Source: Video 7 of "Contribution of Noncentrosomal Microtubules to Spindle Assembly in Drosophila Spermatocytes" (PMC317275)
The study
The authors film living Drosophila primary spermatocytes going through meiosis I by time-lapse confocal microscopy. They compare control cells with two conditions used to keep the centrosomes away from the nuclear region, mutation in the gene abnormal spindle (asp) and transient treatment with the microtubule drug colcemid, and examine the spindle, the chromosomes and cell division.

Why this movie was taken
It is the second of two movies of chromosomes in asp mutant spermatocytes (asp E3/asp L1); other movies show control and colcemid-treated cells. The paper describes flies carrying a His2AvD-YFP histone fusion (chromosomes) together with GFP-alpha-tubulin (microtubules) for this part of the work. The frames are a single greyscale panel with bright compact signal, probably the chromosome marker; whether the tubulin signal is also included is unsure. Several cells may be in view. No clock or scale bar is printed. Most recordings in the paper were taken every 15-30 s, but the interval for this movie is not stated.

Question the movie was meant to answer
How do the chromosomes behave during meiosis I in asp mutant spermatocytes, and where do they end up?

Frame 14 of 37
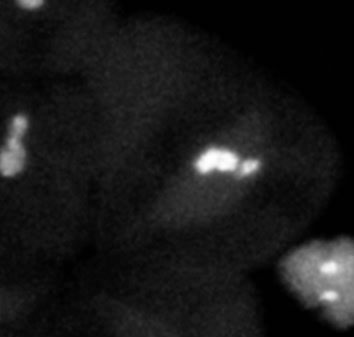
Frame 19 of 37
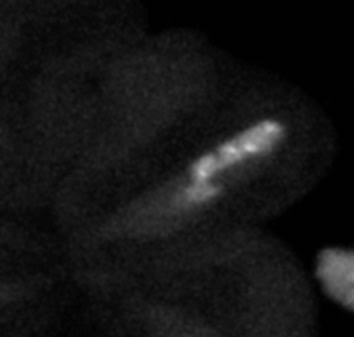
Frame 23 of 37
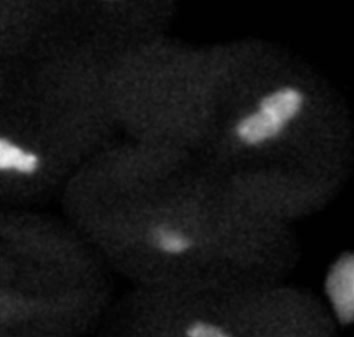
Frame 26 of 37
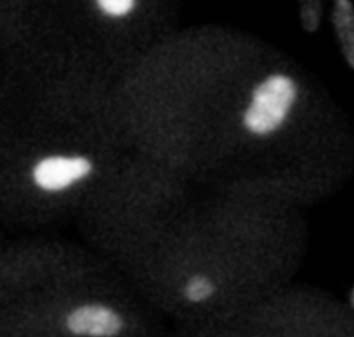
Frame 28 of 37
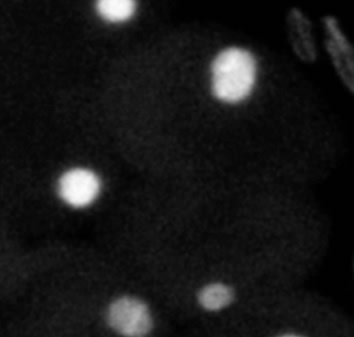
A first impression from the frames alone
One bivalent appears to leave whole, and first, toward the longer side of the spindle zone, giving a 1-against-2 division. Seen: the third body shifts from the flank of the plate to the longer, tapering side of the faint zone in frames 14-16, before the other chromatin stretches. It touches the bar's inner end (18-20), then travels away alone (21-23) without visibly splitting. The rest stays as one group. Inference: the third bivalent was attached to one end only and the other two went to the opposite end. Segregation would then have failed by orientation or non-separation although the chromosomes were still moved apart. Nondisjunction in asp males is already known, so the new part is the order of events: an early mover on the longer half of a lopsided zone. One focal plane leaves the chromosome count uncertain.

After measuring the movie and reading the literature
Small chromosome pair parts from the large ones
In one asp mutant fly sperm-precursor cell, a small dim chromosome body (probably the X-Y pair, or only its visible X) ends up in one daughter and both large pairs in the other, but it does not move before the others, and the label cannot show whether it left whole.

The tests that would decide the claim (centromere position, X and Y tags) cannot be run on this movie, and the test of order came out against it. The event is one cell; of two asp cells followed to the end, one shows it.

What is seen: three chromatin bodies congress, and the cell divides into a large and a small group. The third body carries about 17% of the signal before the plate, and the small daughter group holds 14-21% afterwards. Frames 17-24 are nearly unsaturated. An equal division is unlikely.

The order is not as reported. Between frames 15 and 16 the other chromatin lengthens from 33 to 52 px, in the same step in which the small body shifts. Measured against the cell, the small body moves 9-11 px one way at frame 16 while the leading end of the rest moves 21-22 px the other way. Onset is therefore simultaneous within one frame. Its main travel comes in frames 19-21, as the zone lengthens and the cell cleaves. The plate was off centre, modestly so just before the split, but one case cannot make the longer half a cause.

What the body is: a small third body occurs in three of three cells measured, including the control, although the control's two larger bodies are unequal. Histone-labelled spermatocytes are known to show chromosomes 2, 3 and XY as the visible bodies. The sex bivalent is the natural identification, by inference. But Y carries very little of this histone. What seems to leave whole could be X with Y, or X alone with Y unseen on the other side: nondisjunction in one case, a normal sex-chromosome division in the other.

The large mass resolves into four near-equal clumps at frame 17 at every smoothing, as expected if both autosomal pairs had parted; later clumps are unequal. All of it ends in one daughter. The paper says this of this very video: homologues separate, barely move and tend to cosegregate. Its chromosome figure shows another asp cell; Figures 2-4, 6 and 7 add nothing on this point. That asp males make XY and nullo gametes is established.

In sum: unequal outcome confirmed, early departure refuted, unsplit departure undecidable, cause untested. What is left as new is the description of one cell.

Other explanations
1. First reader's claim (early, whole, pulled by the longer half). Early: against, in every reference frame. Whole: not testable with this label. Pulled by the longer half: 1 case, no force or attachment data. About 0.1.
2. X went SW and a nearly unlabelled Y went NE, i.e. the sex chromosomes disjoined normally and only the autosomes failed. For: small group is 14-21%; the Y kinetochore has minimal His2Av at the metaphase/anaphase transition. Against: nothing in the movie; asp males do make XY gametes, so failure is also plausible. About 0.4.
3. Single univalent of a large autosome. For: signal is about half a large body. Against: a small third body in 3 of 3 cells, including the control. About 0.1.
4. Out-of-focus chromatin hides an equal division. Against: small body small before leaving (17%) and small group small through f37 after decondensation (21%). For: the file is one image per time point; the paper recorded 4-8 sections but does not say whether this movie is a projection. About 0.05.
5. Transport by elongation and furrowing versus kinetochore pull. Timing f19-21 fits the former, but the 9-11 px move at f16 precedes cleavage and fits some earlier pull. Not decided; compatible with the best explanation.

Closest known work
Nearest: PMC317275 (source, passages opened). Same cell, same class of outcome (homologues cosegregate in asp). Differs: no body identity, no order, no amounts.
PMC10047693 (passages opened; Asp/ASPM review): asp males make frequent nullo and diplo (XY, XX) gametes and chromosome migration, not pairing, is altered. Same phenomenon by genetics; no live order. Ripoll 1985 itself not read.
PMC5957430 (passages opened): chromosome identification with His2Av-mRFP; Y has very little. Same reporter histone, not asp; limits the 'whole' claim.
PMC7529252 (passages opened): three visible bodies; bivalents stretch before rapid movement; the XY link fades while autosomes segregate and then splits; 2:6 missegregation in uno mutants. Not asp.
PMC4042853 (passages opened): acentrosomal spermatocyte spindles; no such event in the passages read.
Left as new: only the description, in 1 cell, of the small body going opposite to both large pairs without leading them.

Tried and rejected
'First mover': rejected on the zone axis and in two zone-independent registrations. My own stronger wording, that it is simply the last mover, was narrowed: registration shows it already moving at f16. Unsplit departure by signal conservation (48-53 before, 37-42 at f20-22, 35 at f23): uninformative, because signal fell by a fifth or more and Y is barely labelled. Clump counting as proof of parted homologues: robust in f17, unequal or smoothing-dependent elsewhere. An exact 2:2:1 pattern: holds in the two asp cells, not in the control. Saturation compresses the large bodies in f1-15. Total signal nearly triples by f37 as nuclei decondense, so only within-frame fractions are used. A first registration attempt failed with a software error and was rerun. Video 6 and 8 chromosome signal was too dim for counting.

